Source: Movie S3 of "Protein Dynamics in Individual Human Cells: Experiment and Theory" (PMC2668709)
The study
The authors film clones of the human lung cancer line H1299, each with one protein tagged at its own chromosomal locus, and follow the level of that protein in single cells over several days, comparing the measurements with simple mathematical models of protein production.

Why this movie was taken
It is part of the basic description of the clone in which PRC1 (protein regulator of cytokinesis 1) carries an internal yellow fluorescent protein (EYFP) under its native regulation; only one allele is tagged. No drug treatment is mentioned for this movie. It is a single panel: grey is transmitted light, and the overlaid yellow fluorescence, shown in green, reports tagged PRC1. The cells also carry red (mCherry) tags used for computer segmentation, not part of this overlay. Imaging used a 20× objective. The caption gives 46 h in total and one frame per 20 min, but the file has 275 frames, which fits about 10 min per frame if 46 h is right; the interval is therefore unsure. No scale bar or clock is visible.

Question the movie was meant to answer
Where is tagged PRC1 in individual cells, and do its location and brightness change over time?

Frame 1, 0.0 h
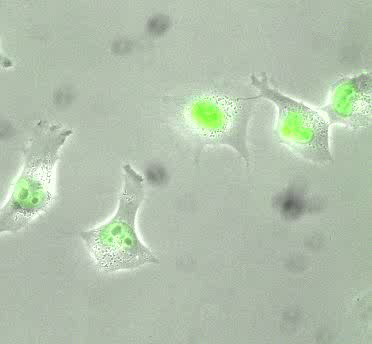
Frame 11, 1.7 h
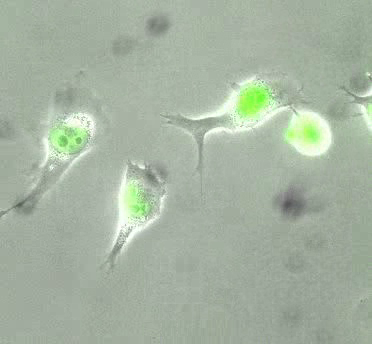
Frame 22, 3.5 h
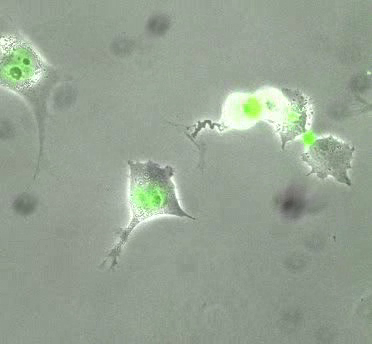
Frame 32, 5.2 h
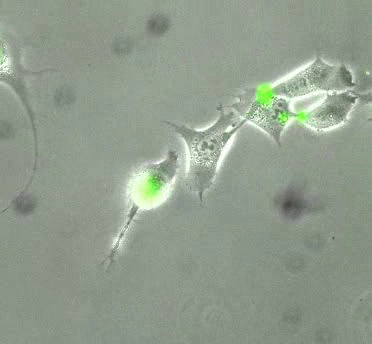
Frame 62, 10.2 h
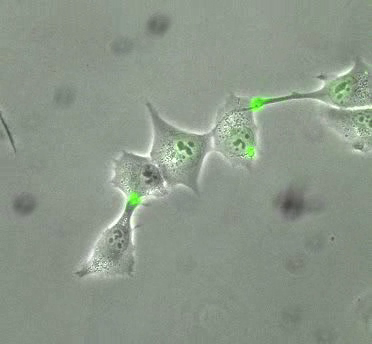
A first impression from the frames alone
A PRC1-positive ring persists for most of the movie and probably passes through two divisions, while other PRC1 bodies fade. Seen: a compact PRC1 body lies beside one nucleus at 0.0-1.7 h. A ring with a rim visible in transmitted light is present in one cell from about 5 h, survives that cell's mitosis near 28 h, passes to one daughter, and is still distinct at 46.0 h. It moves between nucleus and cell edge. Most midbody bodies here shrink, break up or fade within hours of leaving their bridge. Between about 3.5 and 5 h a diffuse cloud in the daughter tightens into the ring, so it could be inherited or newly assembled. Known from other work: internalised midbody remnants can persist as membrane- or actin-coated bodies. Inference: this is a degradation-resistant remnant or PRC1-coated vesicle whose PRC1 exchanges little with the nuclear pool. Survival through nuclear envelope breakdown argues against a simple micronucleus. Passage of the same body through the first division is the weakest link.

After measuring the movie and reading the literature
A protein ring survives its cell's division
In one family of lung cancer cells, a single small ring of the cell-division protein PRC1, probably a leftover from an earlier division, passes whole to one daughter at a division and very likely did so at the division before, although this protein is usually said to be destroyed within hours of division.

What cannot be tested here comes first. There is no marker for a midbody remnant, no DNA or membrane label, no untagged control and no FRAP, so the identity of this object and the reason its PRC1 lasts are inferred. It is also one ring in one lineage.

PRC1 gathers at the midbody, the last bridge between daughter cells. The source paper says this PRC1 passes to one or both daughters and is degraded within hours. Its figures give population curves and one example cell, in which a single lasting ring would not show.

In the raw YFP channel a small bar lies beside the nucleus of the first cell to divide and remains beside it as the cell rounds. At frame 16 it is a lobe next to the new midzone; for three frames it cannot be resolved; at frame 20 a body reappears beside the new midbody and becomes a bar and then a ring. Passage through this division is probable, not shown.

The ring was then measured in 233 frames. It alternates between an open ring and a bar of the same length, 4.62 and 4.68 px, as a tumbling flat ring does. In phase it looks like a round bead in both states, though the shape measurement is noisy. A remnant with a PRC1 belt fits best, and a vesicle with a band is not excluded.

The second division is clear, 1 of 1. The ring is hidden for eleven frames, stands apart from the new midzone at frames 170-171 and enters the upper daughter, where it is present at the end. Its signal is about 11,700 before this division and 9,200 at the end, while nuclear PRC1 rises, falls and rises again. Saturation makes these values lower bounds.

Two measurements narrow the claim. Other PRC1 bodies do not all fade: one holds its level for 81 detections. And bright bodies may hide a central hole through saturation, although the ring's own tracks show the hole repeatedly (34/103 and 15/105) and 23 of the 24 other tracks never do. The same detector finds no track of 12 frames or more in YB1 and none beyond 41 detections in ANLN, which argues against debris or camera artefact but does not show that the finding repeats.

Long-lived midbody remnants in cancer cells are known. The nearest opened paper lists PRC1 as transient at the midbody. What remains as new is this one PRC1-positive ring kept across divisions; a tag effect is not excluded.

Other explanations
1. Two different objects before and after the first division, the later one shed from the new midzone: about 15-20%. For it: three unresolved frames (17-19). Against it: a lobe at 16 and a body at 20 on the same side, with the new midbody separate. This does not affect the second division.
2. Vesicle, vacuole or droplet with a PRC1 band: about 12%. For it: refractile bead in phase. Against it: a flat band is the layout expected of a remnant, though not unique to one.
3. Micronucleus: about 3%. Against it: flat ring geometry, steady signal while nuclear PRC1 rises and falls, survival of mitosis.
4. Autofluorescent debris: about 4%. Against it: ring-shaped signal at saturation, no comparable track in YB1 (0) or ANLN (longest 41). Untagged cells are not shown.
5. Remnant on the cell surface rather than inside: not excluded; it lies at the cell edge at frames 70, 90 and 242.
6. Failure to degrade the EYFP fusion, a tag effect: not excluded.

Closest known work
Nearest opened: PMC9656288, which classes PRC1 with ANLN and AURKB as 'transient' midbody proteins that slowly disappear, while CIT-K, KIF14 and KIF23 persist in post-abscission midbodies. Left as new: one PRC1-positive ring that keeps its signal through one division clearly and probably two. PMC6639393 (opened): midbodies kept in stem and cancer cells, internalised as membrane-bound MBsomes that resist lysosomal degradation; the passages read do not show PRC1 or tracking across divisions. PMC6174351 (opened): review; cells with low autophagy accumulate midbodies. Abstracts only: PMC7525647, PMC7994562. A 2011 paper on accumulation across divisions is known from memory only; one id tried was not available, so long-term inheritance itself is not claimed as new.

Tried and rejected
Assembly of the ring from a cloud at 3.5-5 h: defocus preferred. 'All other PRC1 bodies fade': rejected. Intensity rises at frames 130-140 and 154-157: overlap with the nucleus. Automated re-measurement of the early body missed it at frames 9-10, so those frames rest on viewing. Averaged phase patches were too noisy to prove a sphere. Steady intensity as proof of no exchange: rejected, because of saturation and no FRAP.

